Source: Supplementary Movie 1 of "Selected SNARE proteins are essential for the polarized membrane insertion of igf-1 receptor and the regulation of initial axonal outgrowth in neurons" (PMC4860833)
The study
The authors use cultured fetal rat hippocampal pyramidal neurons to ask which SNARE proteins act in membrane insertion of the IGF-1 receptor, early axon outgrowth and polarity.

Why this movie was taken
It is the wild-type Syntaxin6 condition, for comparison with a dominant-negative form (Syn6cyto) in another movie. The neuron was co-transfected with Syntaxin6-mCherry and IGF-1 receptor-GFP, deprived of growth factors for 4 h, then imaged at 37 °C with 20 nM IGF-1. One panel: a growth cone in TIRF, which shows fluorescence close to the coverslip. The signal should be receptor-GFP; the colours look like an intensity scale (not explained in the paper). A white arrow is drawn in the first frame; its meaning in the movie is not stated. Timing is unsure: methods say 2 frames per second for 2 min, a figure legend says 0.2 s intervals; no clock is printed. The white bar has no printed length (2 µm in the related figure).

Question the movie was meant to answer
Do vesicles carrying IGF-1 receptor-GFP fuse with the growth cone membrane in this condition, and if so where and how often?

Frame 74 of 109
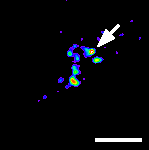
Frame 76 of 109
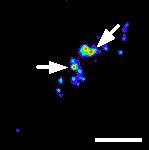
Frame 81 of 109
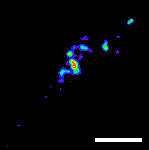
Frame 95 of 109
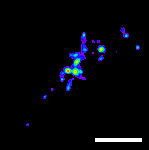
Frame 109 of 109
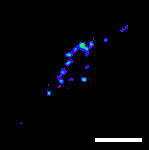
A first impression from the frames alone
The last marked site holds a carrier, widens, and keeps flaring after annotation stops. Receptor condenses at this site at 76, is saturated at 78, is a bright elongated patch at 81, and produces strong compact peaks at nearly the same point at 87 and about 0.1 µm away at 99. The notes record a widening in more than one direction between the hold and the patch of 81, one of the few halo-like changes. The 99 flare extends the recurrence beyond earlier notes. Inference: partial release followed by recapture or refilling, or successive vesicles at one site. Later flares are unmarked, so the arrow count may reflect selection and not the end of activity.

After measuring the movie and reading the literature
One growth-cone spot keeps lighting up, cause unknown
A spot in one nerve growth cone where a growth-factor receptor glows does flare again after its marker arrow disappears, but it flared before the arrow too, other fixed spots in both movies do the same, and the movie cannot show whether these flares are membrane fusions, a refilled vesicle or ordinary flicker.

Fusion cannot be tested in this movie: it is clipped, thresholded, 2 frames per second and uses ordinary GFP. What follows concerns flares at one site in one growth cone.

The first reader saw correctly. Receptor-GFP condenses at one point at frame 76, stays near or at saturation through 79, dims and spreads at 80, is an elongated bright patch at 81, and flares at 87 and 99 within about one pixel. The most release-like step is 79 to 80: the centre loses more than half its signal, the surround gains, and the local total holds while the rest of the cell halves. Only 4 of 134 comparable drops here do this, and 0 of 35 in the Syn6cyto cell.

That is not enough for a refilled vesicle. Frame 79 was clipped, the spread is lobed near neighbouring spots, and by 81 the local total has risen by about two thirds, so receptor was added. The drops after 81, 87 and 99 show no ring-like spread.

Nor is recurrence special to this site. It was bright at 30, 54-55, 63-64 and 72, before its arrow. The 12 brightest spots in this cell each had 3-8 bouts. Bright peaks return to the same place 3.2 times more often than jittered positions, 3.1 times without this site, and 5.1 times in the Syn6cyto cell, although the paper reports threefold fewer fusions in that condition. In these two cells, then, fixed receptor-rich spots need not mark Syntaxin6-dependent fusion.

Three results go against plain flicker. The site is over-represented late (6 of 55 bright peaks after 82, against 6 of 219 up to 75; p = 0.004, uncorrected for about 12 sites). Its flares are bunched in time, and the four-frame hold exceeds shuffled frames (2-3%). Successive deliveries therefore remain possible, at about one in four.

The arrow's end means little. Nine arrows last exactly five frames and this one six. Of 50 strong flares that halve within two frames, about 38 are unmarked, 87 and 99 included. I found no scoring rule in the Methods passage read, and the flares are not shown to be fusions, so this shows selection, not miscounting. Figure 6a matches frames 24-31 in 0.5 s steps, which makes the clip about 54 s.

The paper passages read do not discuss repeat use of sites. Consecutive receptor insertions at one place are known for other receptors in older neurons. Most likely this is a persistent, strongly fluctuating receptor spot; successive deliveries are possible, kiss-and-run unlikely.

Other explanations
1. Successive carriers delivered to, and perhaps fusing at, one site: about 27%. For: near-dark frames (core 3 in 84, 14 in 98, 0 in 101) between full flares; late enrichment and bunching. Against: recurrence of fixed spots is at least as strong in the one Syn6cyto cell, where the paper reports threefold fewer fusions; no ring-like spread after 81, 87 or 99.
2. Partial release, then recapture or refilling of one carrier: about 6%. For: widening with unchanged total at 79-80 and refocusing at 81. Against: one frame, clipped beforehand, uneven lobes on neighbouring spots; disc total rises 65% by 81; near-dark gaps later, which a docked carrier would show only if its GFP were quenched.
3. A vesicle passing along a track: about 3%. Against: lag 0 and one-frame correlations with adjacent spots (61,73) and (71,75) are -0.07 to 0.08 and the peak stays within about 1 px. One two-frame value of 0.34 with (80,72), out of 40, goes the other way.
4. Camera noise, drift or rescaling alone: about 4%. Against: drift 0.3 px or less; frame maxima vary, so frames are not rescaled singly; peaks of 200 or more number 78 in 1,315 on-cell pixels against 2 in 16,617 off-cell. For: an off-cell speck reached 214, so one single-frame flare is weak evidence.

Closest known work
PMC4217495 (opened), the nearest: in hippocampal and striatal neurons, 12-19% of persistent receptor insertions are followed by another at the same location, called a hot spot, tested against a random model and attributed to kiss-and-run. Same: repeated receptor events at one place in TIRF. Differs: transferrin receptor, B2AR and GluR1 with a pH-sensitive tag at 10 Hz; persistent events only after 10 days in culture; brightness between events rarely reached background, whereas here it falls below the display cutoff. Left as new: only the receptor, the very young growth cone and the Syn6cyto comparison, and only if these flares are insertions, which is untested.
PMC7427632 (opened in passages): review of exocytosis in neuronal development, covering kiss-and-run and fusion hot spots in insulin-secreting cells; cites the source paper; the passages read do not describe repeat insertion of the IGF-1 receptor.
PMC5525284 (not opened, abstract): model of receptor spread after fusion in TIRF. PMC11190432 (not opened, abstract): automated detection of neuronal exocytosis.

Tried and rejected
Camera-grid origin of the recurrence: no common lattice in peak positions. Drift: 0.3 px or less. Repeated frames: none. Whole-cell dimming at 80: the rest halved but the site total held. Track transit: no adjacent-spot lag correlation. First jitter test left off-cell draws in place, which made it conservative (2.5 and 4.3 times); redrawn on the cell it gives 3.2 and 5.1. Cannot be run: fusion test with unclipped raw data and a pH-sensitive tag; no known fusion is available as a positive control for the widening measure. The drop counts (134 and 35) depend on threshold and background and are not fusion counts.

